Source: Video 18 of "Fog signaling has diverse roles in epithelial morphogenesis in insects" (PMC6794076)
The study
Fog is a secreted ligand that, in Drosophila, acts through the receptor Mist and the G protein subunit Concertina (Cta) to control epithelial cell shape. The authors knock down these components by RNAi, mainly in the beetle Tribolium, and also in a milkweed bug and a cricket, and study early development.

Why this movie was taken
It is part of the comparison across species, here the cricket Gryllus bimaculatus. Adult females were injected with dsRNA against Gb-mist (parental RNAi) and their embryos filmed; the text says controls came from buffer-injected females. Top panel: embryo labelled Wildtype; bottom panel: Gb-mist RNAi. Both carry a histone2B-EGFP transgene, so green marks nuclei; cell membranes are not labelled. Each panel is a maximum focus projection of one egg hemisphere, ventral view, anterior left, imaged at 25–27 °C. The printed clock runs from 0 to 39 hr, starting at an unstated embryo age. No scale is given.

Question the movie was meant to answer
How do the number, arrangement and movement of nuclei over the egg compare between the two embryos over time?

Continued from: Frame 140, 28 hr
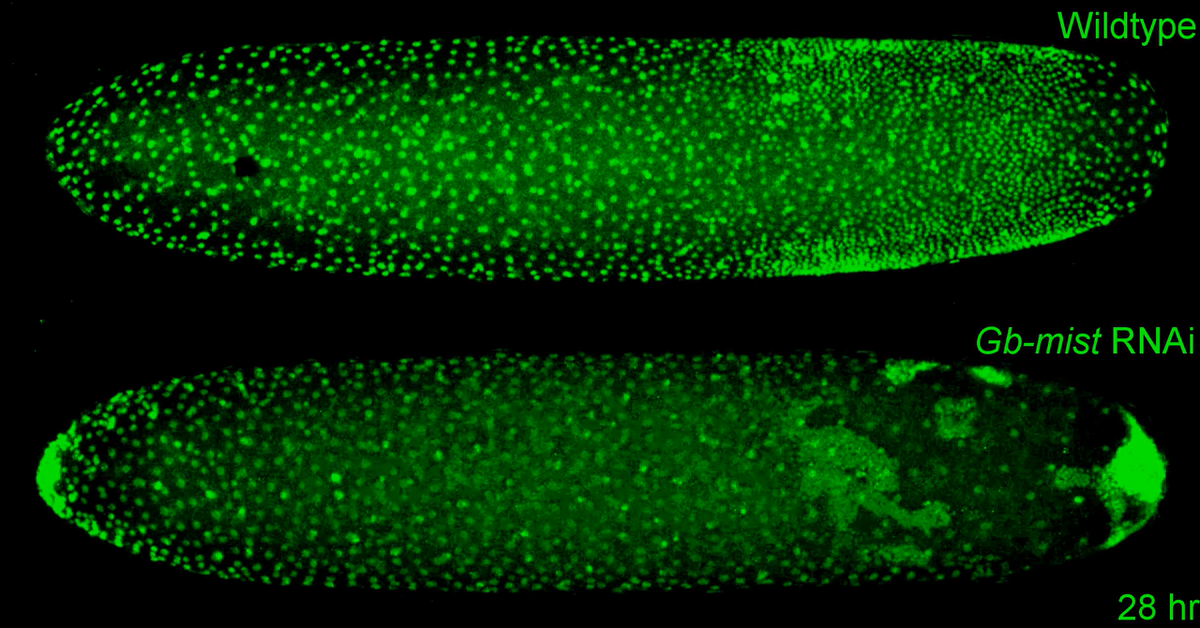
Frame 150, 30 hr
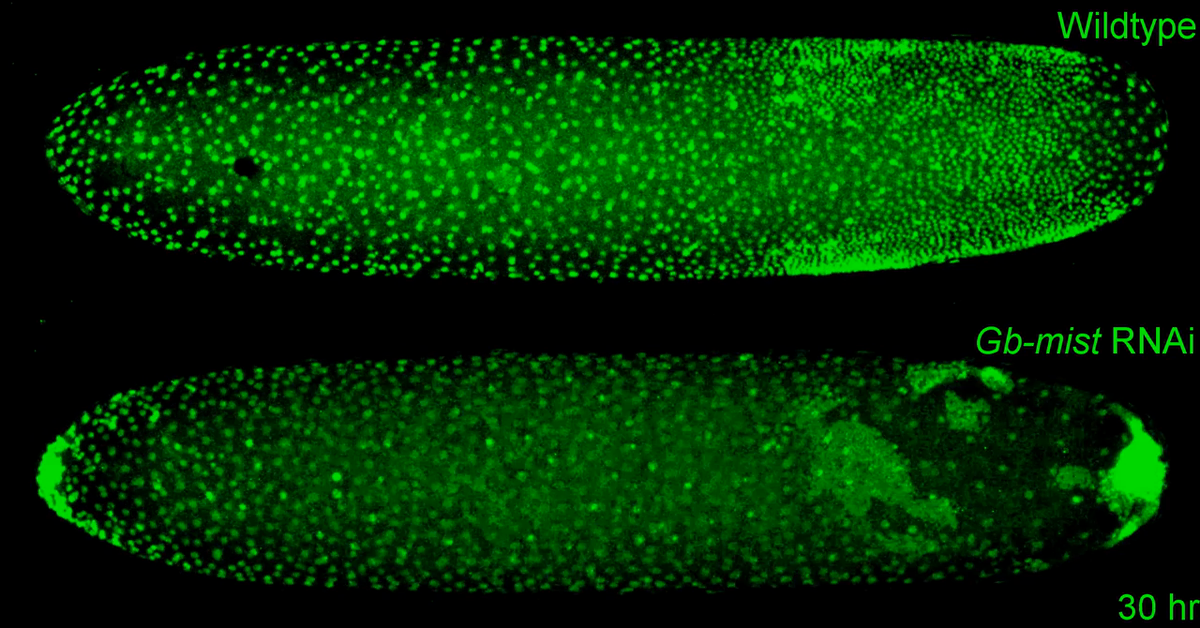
The Gb-mist RNAi fragments keep smoothing their outlines and sealing small gaps, as cohesive tissue with tension along its margins would. The fused island's nucleus-poor centre fills by about 29 hr, and the tiny holes in the middle sheet become hard to find. The sheet's thin posterior tongue thickens as the notch beside it fills in, leaving a more compact patch. Along one flank, the anterior dense cluster spreads toward its posterior neighbour until only a narrow space separates them. Residual adhesion and contraction therefore still support local repair, but the large gap remains and no continuous rudiment forms.

The finger ahead of the posterior cap is now a rounded island that stays put, supporting the earlier suggestion that it pinched off. Large nuclei still sit scattered across the gap.

In the control, the dense flanks' anterior limit sharpens and shifts slightly posteriorly, and nuclei just ahead of the posterior pole pack nearly a fifth tighter. The number of visible nuclei has almost stopped rising, at about 2,130, so the rudiment now condenses mainly by rearrangement within an unbroken sheet.

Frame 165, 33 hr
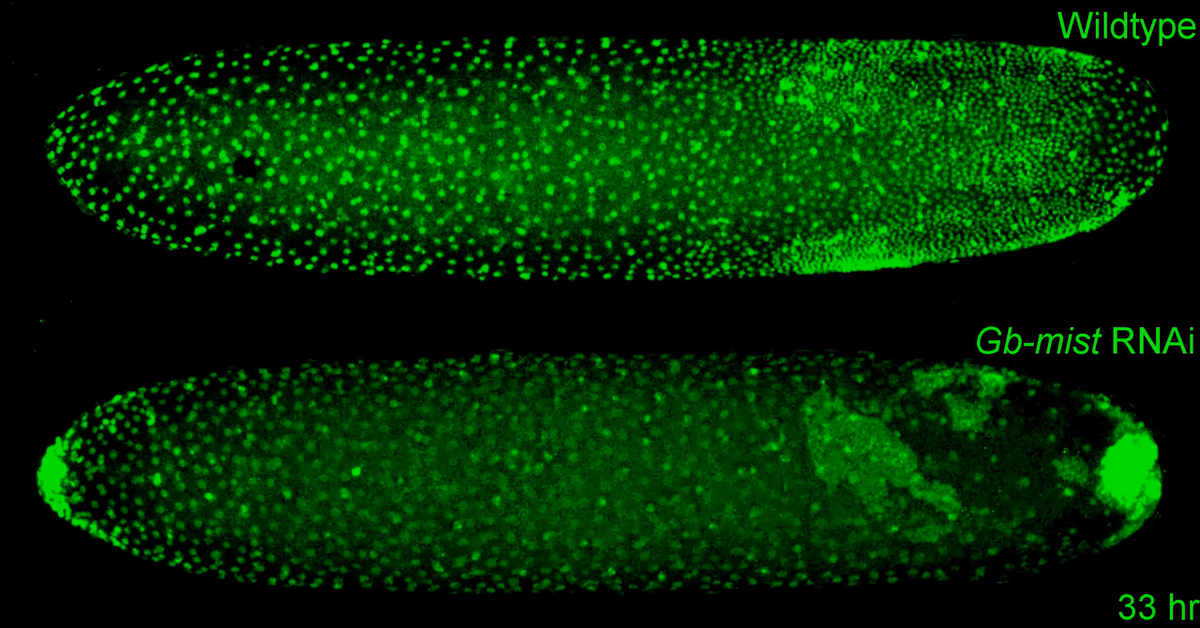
The Gb-mist RNAi fragments keep rounding and joining, but still build no continuous rudiment. The two flank clusters meet by about 31 hr, and the island ventral to them joins, enclosing a hole that then becomes indistinct. Residual adhesion and margin tension probably drive this closure. The posterior cap condenses into an oval mass as its side strand shortens and loosens into scattered cells, while the pinched-off island stays separate.

The middle fragment now has a sharp anterior border against larger, sparser nuclei and takes in a lobe on its flank side. It looks less like the recoiling edge of one sheet, as I described earlier, and more like a discrete patch of embryo-like tissue. Cells may therefore still sort into embryonic and extraembryonic types without assembling properly.

In the control, dense flank tissue spreads onto the ventral side, most clearly at its anterior end, and the packed nuclei edge closer to the posterior pole. Both flanks move steadily inward while the ventral midline does not shift sideways, so the paired rudiments are converging within an unbroken sheet.

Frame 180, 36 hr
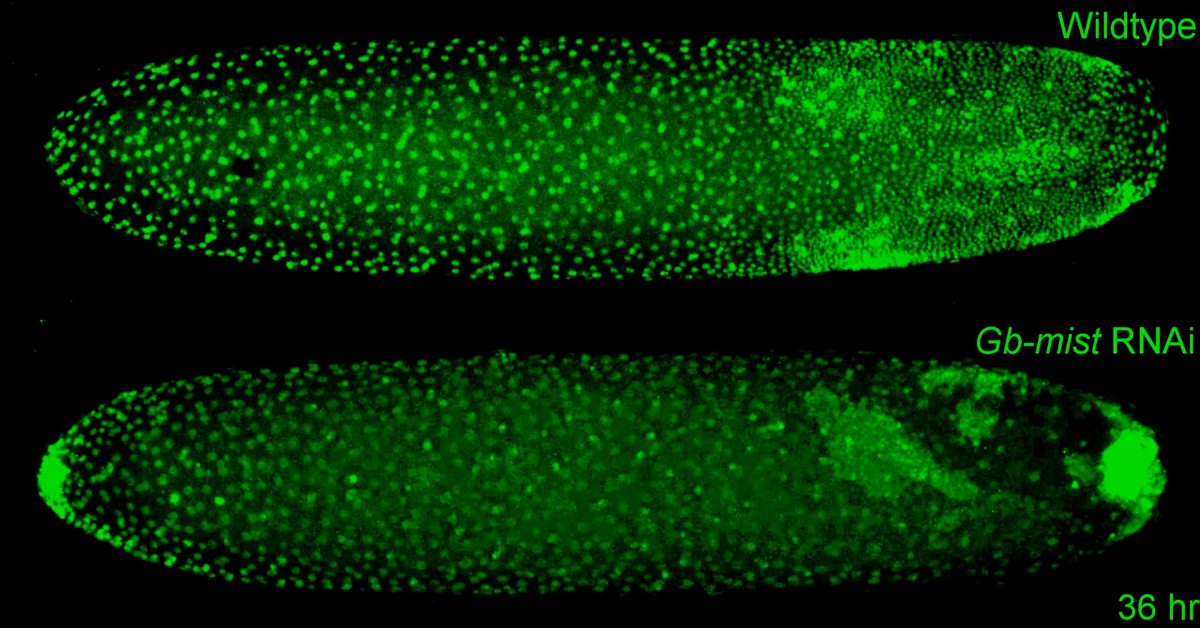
The control embryo is now gathering its posterior ventral midline as well as its flanks. A diffuse crowd of nuclei in front of the posterior pole narrows into a lengthwise streak by 36 hr, while the dense anterior flank tissue spreads a little further ventrally. Tissue on either side moves toward the midline by about 4% of egg width in these 3 hours, so convergence of the paired rudiments contributes to the streak. Mesoderm internalization, known from the ventral midline of other insect embryos, may be starting there too, but crowded nuclei in a projection cannot tell us whether cells are stacking or moving inward.

The Gb-mist RNAi embryo forms no comparable midline streak in view. Its middle fragment instead becomes a smoother, tapering wedge: its anterior border draws posteriorly, its thin tail thickens, and the small patch beside it fades into the surroundings. This suggests continued contraction within a cohesive but isolated piece. The pinched-off island comes almost against the posterior cap, while the flank island now keeps only a slender link to its cluster, so its joining was loose. Local cohesion therefore persists without embryo-wide assembly.

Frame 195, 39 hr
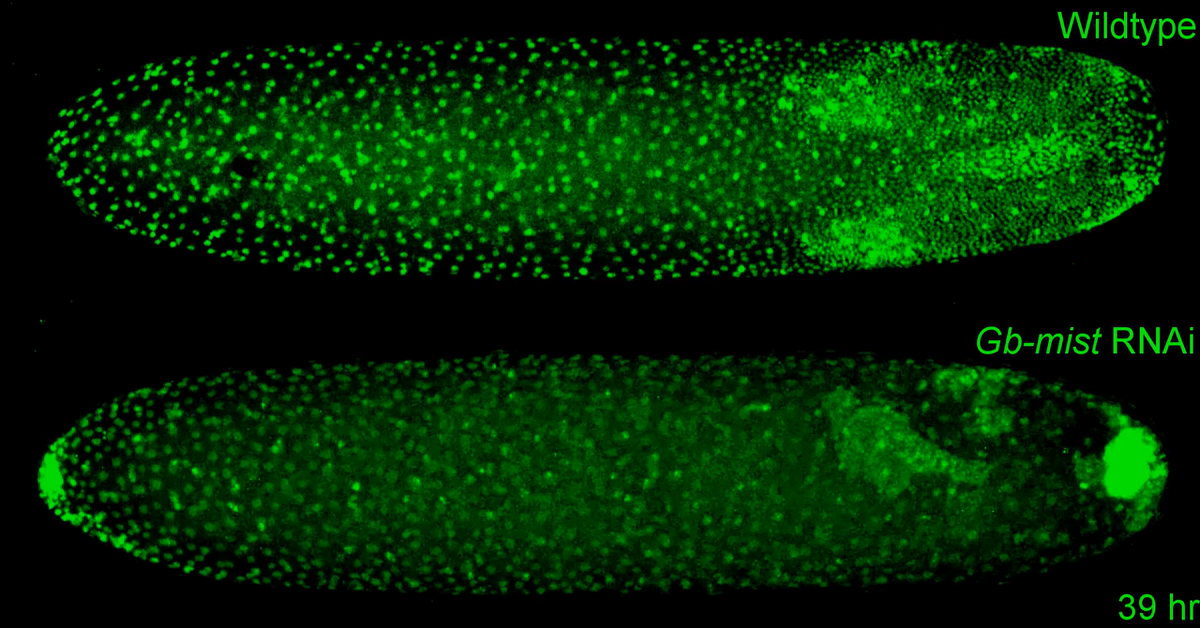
The control's germ rudiment is taking on the layout of an embryo. The dense patch on one flank draws off the egg's edge onto the ventral side and compacts, and its partner on the other flank tightens, so the pair sits ahead of the midline streak much as head lobes would. The streak persists and extends slightly anteriorly while both flanks keep moving inward. This makes a passing cluster less likely and confirms convergence, but whether mesoderm also moves inside cannot be seen. Large nuclei dot the field of small ones; they may be extraembryonic cells above or yolk cells below.

The Gb-mist RNAi fragments still contract without assembling. The middle wedge narrows and its anterior border retreats posteriorly, the flank island draws closer to its cluster, and the cap and anterior clump compact further. Along one side of the gap, larger nuclei now look more continuous toward the cap, perhaps because extraembryonic cells are spreading there. Cell gathering therefore survives this knockdown, while a continuous, coordinated sheet does not. Mist is probably needed for even cohesion or cellularization, although one embryo without a membrane label cannot say which.

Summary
A cricket blastoderm must gather scattered cells into a germ rudiment while still covering the yolk. At 0 hr, histone2B-EGFP shows similar numbers of nuclei spread from pole to pole in both embryos. The control gathers nuclei along both posterior flanks by 5 hr. From about 10 hr its flanks move inward and posteriorly while posterior ventral nuclei become about three times denser. By 39 hr dense paired patches, probably head lobes, lie ahead of a midline streak. Its sheet shows no breaks.

The Gb-mist RNAi blastoderm also multiplies and gathers cells, but a flank patch forms from 4 hr with spaces beside it by 7 hr. A ventral gap opens at about 13 hr, and the sheet breaks into pieces by about 21 hr. The pieces contract, round up and sometimes join, yet never assemble a continuous rudiment in view. Cells within pieces evidently still cohere and probably generate tension. Mist, presumably through Fog, Cta and actomyosin, may help the sheet form complete cells or share tension evenly. In this study's membrane-labelled beetle movie, one mist knockdown forms a cell sheet that later clumps into islands, which fits, but nuclei alone cannot decide for the cricket.

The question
The movie answers most of this. Arrangement and movement differ clearly: the control's flanks converge smoothly into a paired, midline-centred pattern, while the knockdown clusters irregularly, its anterior nuclei drift toward the anterior pole from 10 hr, and the rest moves as separate contracting patches around sparse areas (24 to 39 hr), with dense clumps at both poles. Number can be estimated. Control nuclei in view rise from about 1,260 to 2,130 by 28 to 30 hr, nearly all in the posterior half. Knockdown nuclei rise from about 1,170 to 1,610 by 10 to 12 hr; later counts fall as clumps merge, so loss cannot be measured. Division and movement from the hidden dorsal side may both add nuclei. One embryo per condition, uncertain stage matching and no membrane label leave variability and cause open.

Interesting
1. Posterior ventral nuclei start equally spaced, but the knockdown doubles their density by 8 hr; the control reaches that only at about 19 hr. The knockdown may be further advanced or divide early; delay does not fit. I am fairly sure of the difference, not its cause. Gryllus divisions slow as nuclei crowd (PMC9259616), so stage-matched nuclear tracking with mitotic staining would test it.

2. Large nuclei stay scattered across the gaps while packed pieces retract. They are about as large as anterior nuclei, which favours extraembryonic cells, meaning the surface is not bare, over yolk nuclei. I am confident they behave differently, but unsure of their identity. Membrane labelling, optical sections and a serosal marker such as zen would separate these.

3. Knockdown anterior nuclei drift anteriorly from 10 hr, crowd at the pole from 16 to 17 hr and form a tight clump by 20 to 22 hr, far from the main break. The control shows no such drift. This could reflect sheet-wide imbalance of tension, or dying cells collecting there. I am sure of the clump, unsure of its cause. Cell-death staining, laser cuts with myosin imaging, and more embryos with a second, non-overlapping dsRNA would help.

